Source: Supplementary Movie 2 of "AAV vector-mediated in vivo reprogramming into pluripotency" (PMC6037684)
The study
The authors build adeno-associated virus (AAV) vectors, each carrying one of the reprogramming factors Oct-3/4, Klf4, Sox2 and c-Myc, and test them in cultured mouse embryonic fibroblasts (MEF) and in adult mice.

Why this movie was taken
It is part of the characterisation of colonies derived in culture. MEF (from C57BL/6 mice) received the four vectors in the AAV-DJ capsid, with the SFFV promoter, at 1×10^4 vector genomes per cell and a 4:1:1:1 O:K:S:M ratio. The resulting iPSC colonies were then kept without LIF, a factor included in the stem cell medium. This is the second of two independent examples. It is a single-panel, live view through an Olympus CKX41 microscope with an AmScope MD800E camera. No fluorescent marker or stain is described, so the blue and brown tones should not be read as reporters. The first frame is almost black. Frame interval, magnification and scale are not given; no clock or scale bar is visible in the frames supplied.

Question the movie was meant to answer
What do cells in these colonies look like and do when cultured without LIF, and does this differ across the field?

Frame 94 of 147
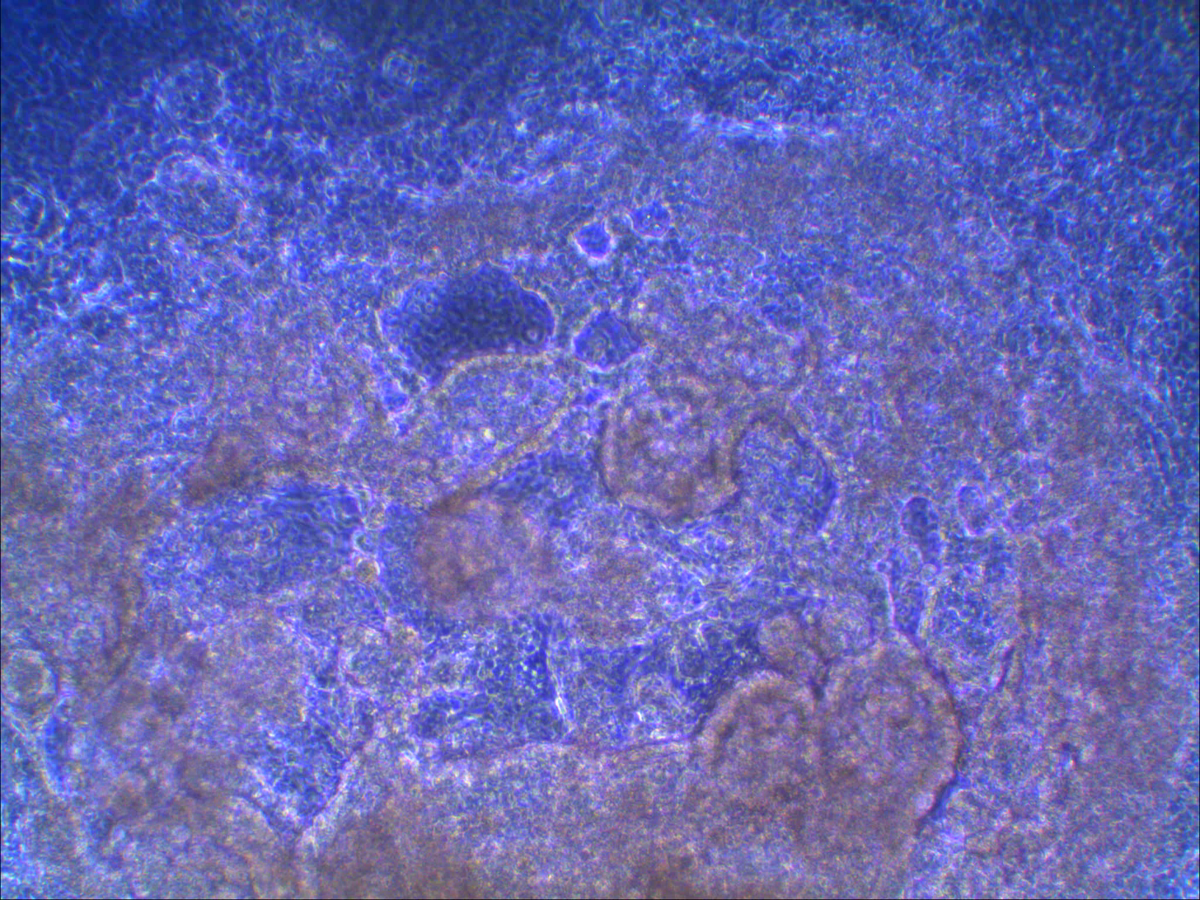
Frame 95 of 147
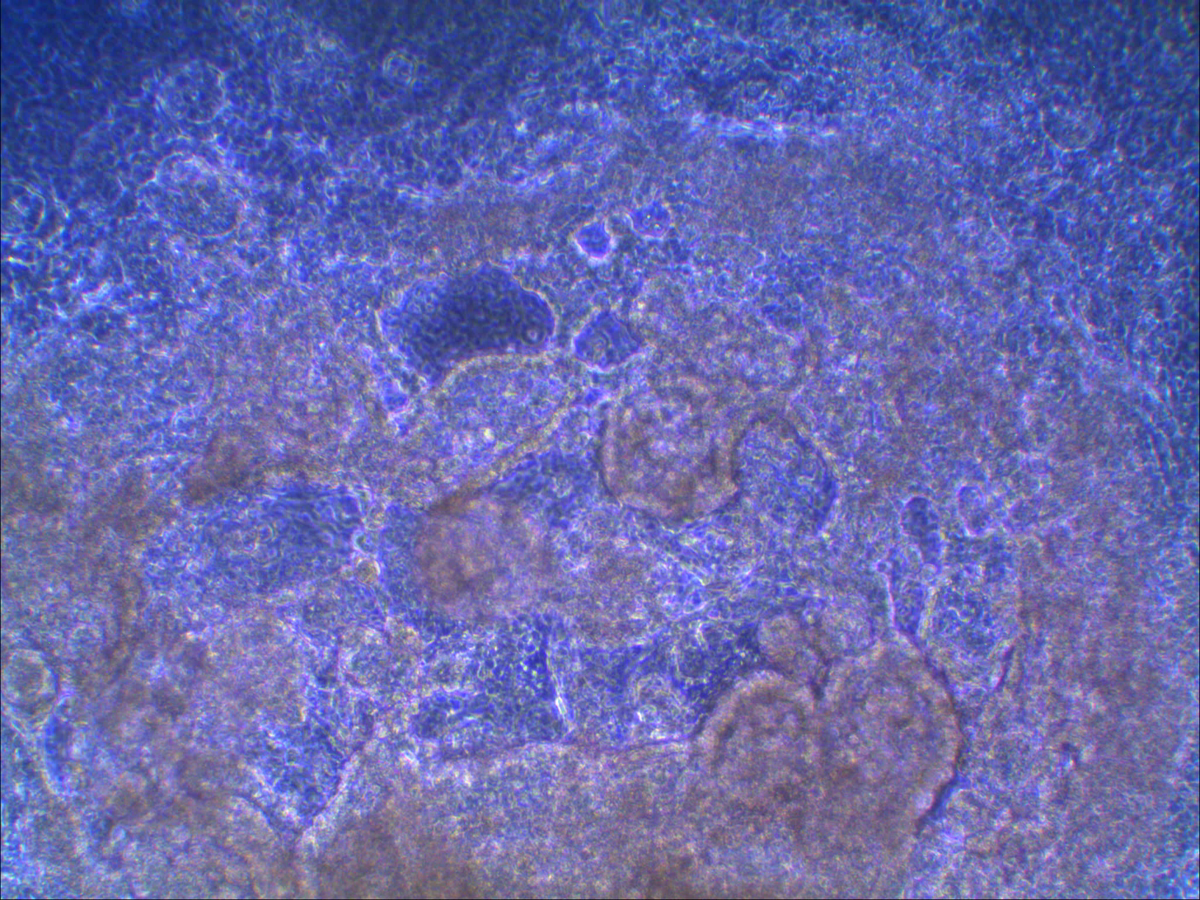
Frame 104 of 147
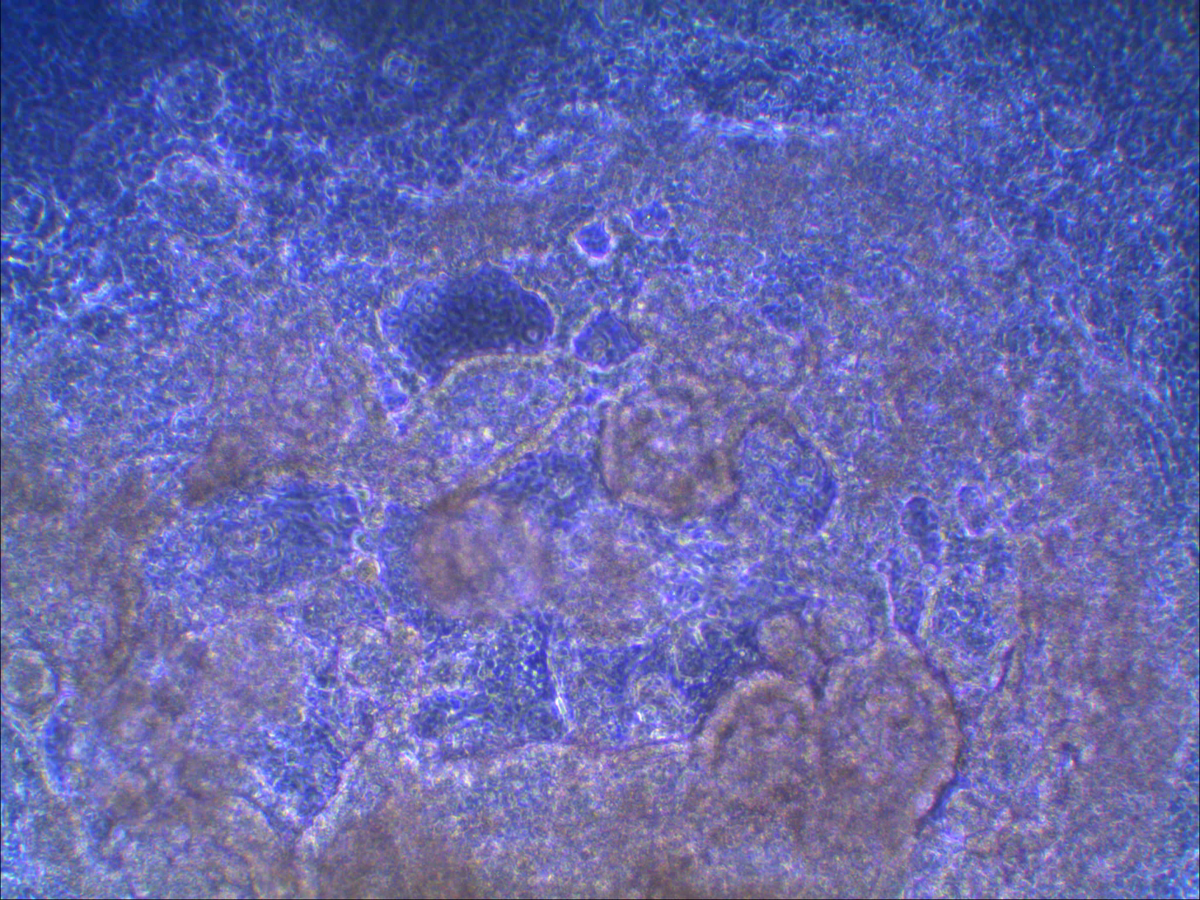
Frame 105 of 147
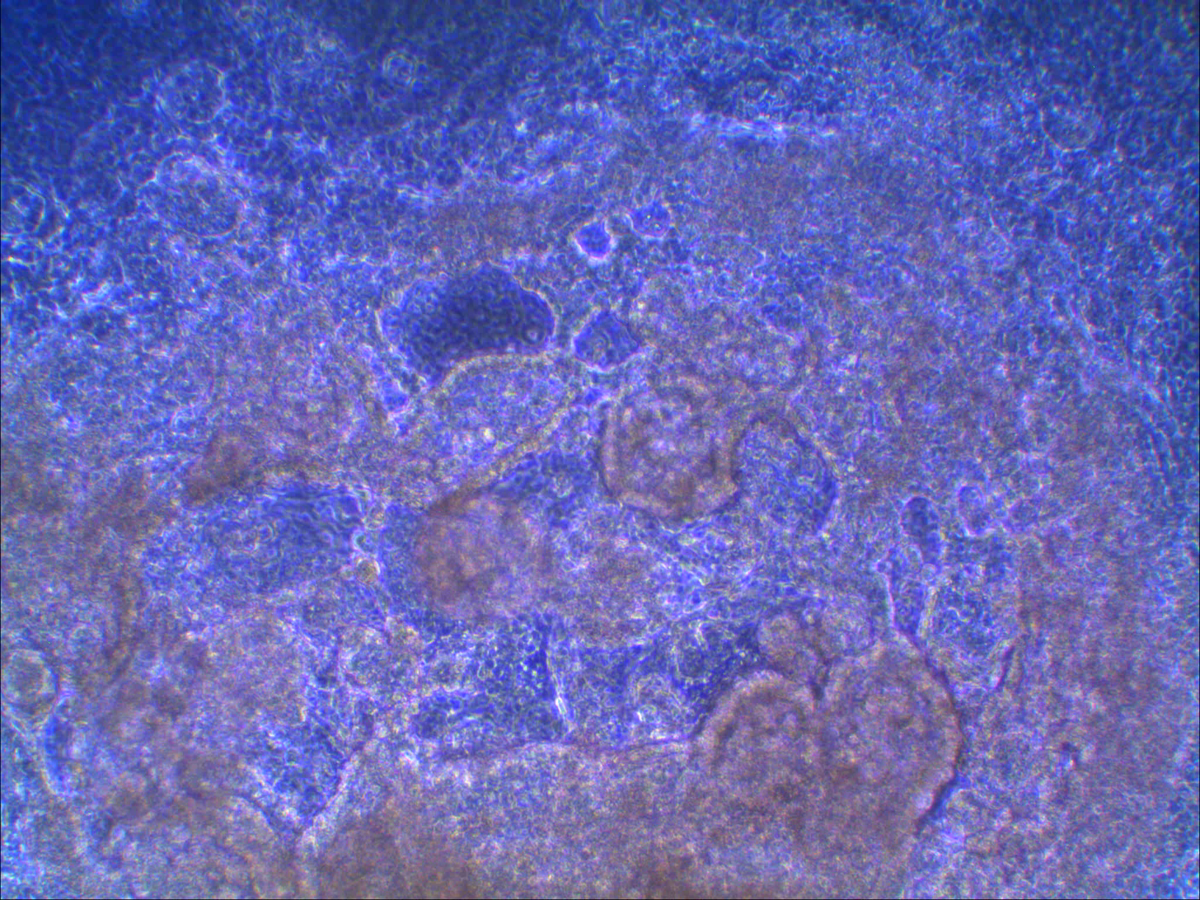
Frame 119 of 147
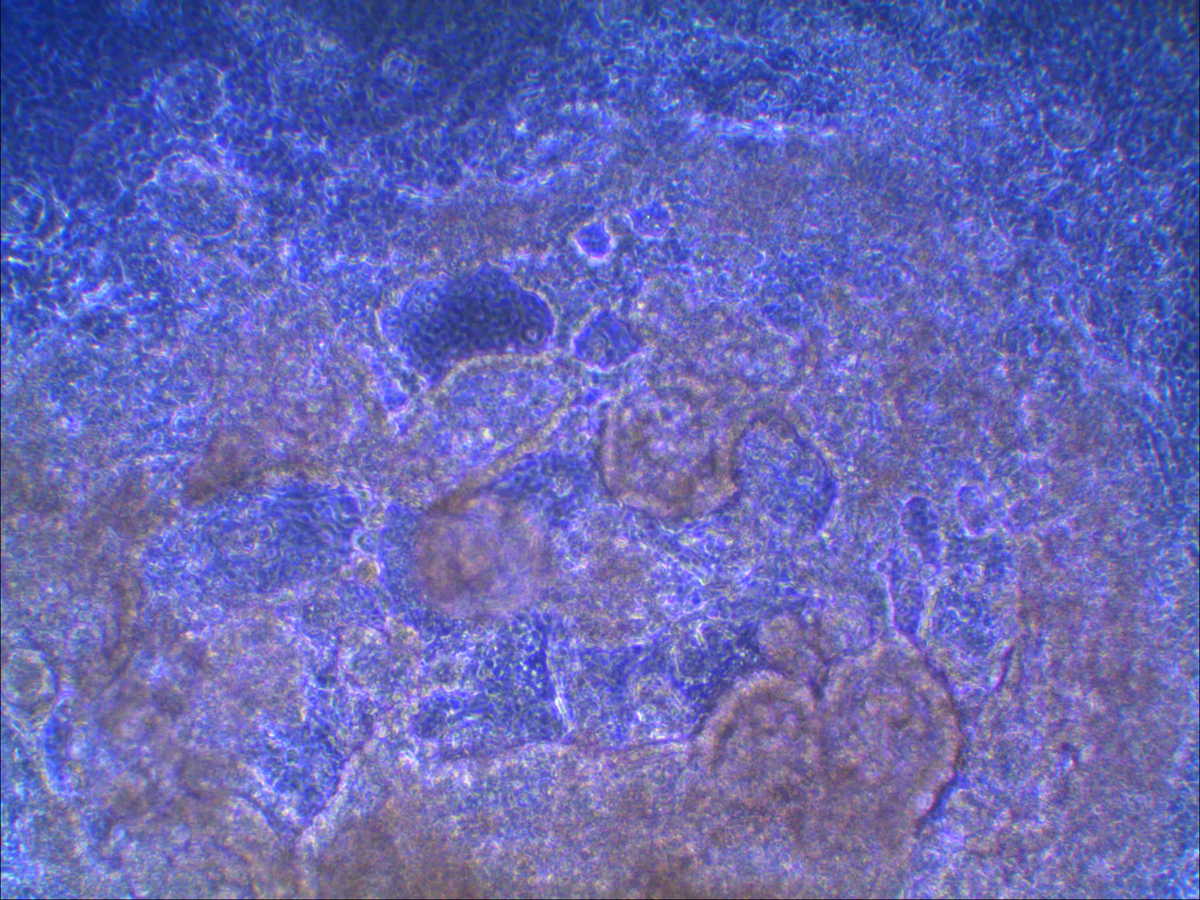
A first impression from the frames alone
A premature beat of the mass followed by a compensatory-like pause. From frame 84 the mass beats at 84, 97, 110, 120 and 136. The gaps are 13, 13, 10 and 16, and 10 + 16 equals two gaps of 13. The beat at 120 therefore looks like an early extra beat inserted into a preserved 13-frame rhythm, with a pause that restores the timing. It comes one frame after the core moved at 119, so the core may have escaped into the surrounding cells once. In heart muscle, a full compensatory pause is known when an ectopic beat makes tissue refractory to the next impulse without resetting the pacemaker. The other late beats (84, 97, 110, 136) fall within a frame of beats in the tissue beside the clear space, about every second one. This could be 2:1 transmission from that fast focus. Earlier mass beats do not show this lock, and the pattern was found after the fact.

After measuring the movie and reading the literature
Uneven heartbeat-like twitching, not a proven extra beat
A clump of probable heart cells grown from reprogrammed skin cells beats early once and then pauses, but its beating is uneven throughout the clip, so this single short-then-long pair is weak evidence for a true extra beat.

What cannot be tested comes first. The clip has no electrical or calcium signal, no time scale and only ten gaps between mass beats. Most of the mass moves within one frame, so where a beat starts cannot be seen. Cause and mechanism are therefore untested.

The timing itself is right. The mass beats at 84.1, 97.0, 109.9, 119.9 and 135.6. The last two gaps, 10.0 and 15.7, sum to twice the 12.9 before them, and the beat at 120 is full size. Lost frames are excluded because two neighbouring oscillators kept even time.

The meaning given to it is not supported. A compensatory pause needs a steady rhythm to preserve, and this mass has none: gaps run from 8.5 to 15.7, with a CV about five times that of the core or the left focus. The pattern appears once in ten gaps. Shuffled gaps give it in 4.2% of orders, a looser version in 18.5%, before allowing for the choice of pattern and region. The earlier clearly short gap was not fully compensated.

Escape from the core: a core beat closely precedes the mass in 3 of 10 beats, two of them not early, which is what chance gives (p 0.51). Two-to-one following of the left focus: 4 of the last 5 mass beats coincide with it, but 0 of 10 follow it within two frames, and such a run arises in 13% of shuffles. Read as a long delay, the four are nearly constant (5.6-6.0 frames), so this is weak rather than excluded.

Evidence against my own reading: the uncorrected 2.6-4.2% is low, and the mass alternates with the tissue on its right in 10 of 10 beats. Their best five-beat phase run survives correction over four regions (p 0.041), though the correlation of their gaps does not (p 0.075). Some weak coupling may therefore shape the mass's timing.

Movie 1 shows no early beat with a matching pause (0 of 1). The source paper reports beating cells, with no rhythm analysis in Fig. 1, Fig. 4 or the text and supplement passages read. The nearest paper opened, PMC6773847, already describes spontaneous beat variability in stem-cell-derived cardiomyocytes; PMC8178324 measured it by video, and parasystole theory has been tested in human iPSC spheroids.

Conclusion, for this one mass: a real short-long pair, most simply ordinary beat variability. Longer calcium recordings are needed for more.

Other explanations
1. Premature beat escaping from the core, with full compensatory pause (about 0.07). For: core moves at 118-119, mass at 120. Against: a core beat precedes the mass by 2 frames or less in 3 of 10 mass beats (97, 120, 136), two of them not premature, and chance gives this many (p 0.51; within 1 frame 2 of 10, p 0.38). The core follows the mass at 26, 49, 57 and 110. At 119 weak movement already covers the upper mass too. The core continues unchanged.
2. 2:1 transmission from the left focus (about 0.10). For: 4 of the last 5 mass beats lie within 1 frame of a left beat; alternate left beats at 85, 97.4, 110.4, 123.3, 136.2 mark where a beat would be missing. Counted as a long delay, left-to-mass time is 5.6, 6.0, 5.9 and 5.6 for these four, nearly constant. Against: 0 of 10 mass beats follow a left beat within 2 frames; the mass leads its matching beat by 0.4-0.9 frame and at 84 moves first; earlier delays scatter from 2.3 to 4.6; a five-beat run this good occurs in 13% of shuffles, whole clip p 0.37.
3. Weak variable coupling with the tissue to the right, contributing to this pair (about 0.13). For: strict alternation, 10 of 10 mass beats; mass-to-right delays 2.8, 2.5, 4.3, 4.3, 6.5, 6.6, 6.5, 5.9, 9.0, 6.3; gap correlation 0.69; best five-beat phase run p 0.009 alone, 0.041 after correction over four regions. Against: the gap correlation becomes p 0.075 after correction over lags and regions; alternation alone occurs in 29% of shuffles; whole-clip phase p 0.061; mass timing in the right cycle does not clearly predict the right gap (r 0.41, 10 pairs); the rising delay (r 0.85) could equally be two free oscillators drifting apart.
4. Dropped frames or codec: rejected (regular core and left focus).

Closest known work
Nearest: PMC6773847 (passages opened). Beat-rate variability of spontaneously beating human ES/iPS-derived embryoid bodies, with CV and Poincare plots; cites its own mouse ES work. Same: spontaneously variable gaps in stem-cell-derived cardiomyocytes. Differs: electrodes, human cells, drugs.
PMC8178324 (passages opened). Beat gaps from video of mouse primary and human ES cardiomyocyte clusters; gap fluctuation in clusters sometimes larger than in single cells; joined clusters synchronise. Same: video-measured variability. Differs: isolated clusters.
PMC12900431 (passages opened). Phase resetting and modulated parasystole using paced human iPSC cardiomyocyte spheroids. Same: theory of competing oscillators and premature beats, as the reader invokes. Differs: paced, with known activation and patient ECGs.
PMC8633008 (abstract only): image analysis of beating in mouse embryoid bodies.
Left as new: only the particular arrangement in this one movie, an irregular mass beside more regular foci; no new mechanism.

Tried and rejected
Region traces alone mixed mass, core and right-tissue motion, so ICA and templates were used. In the joint mass/core fit, right-tissue motion leaks into the core score (e.g. frames 53, 91). Phase tests against four regions with gap-shuffled surrogates: none significant over the whole clip; only the right tissue's best five-beat run survives correction (0.041). Core-lead counts: chance level. Dropped frames and drift rejected. Onset maps could not locate the start of a beat. The right tissue moves again at the last frame, 147, five frames after its beat at 142; not interpreted because the record ends there.

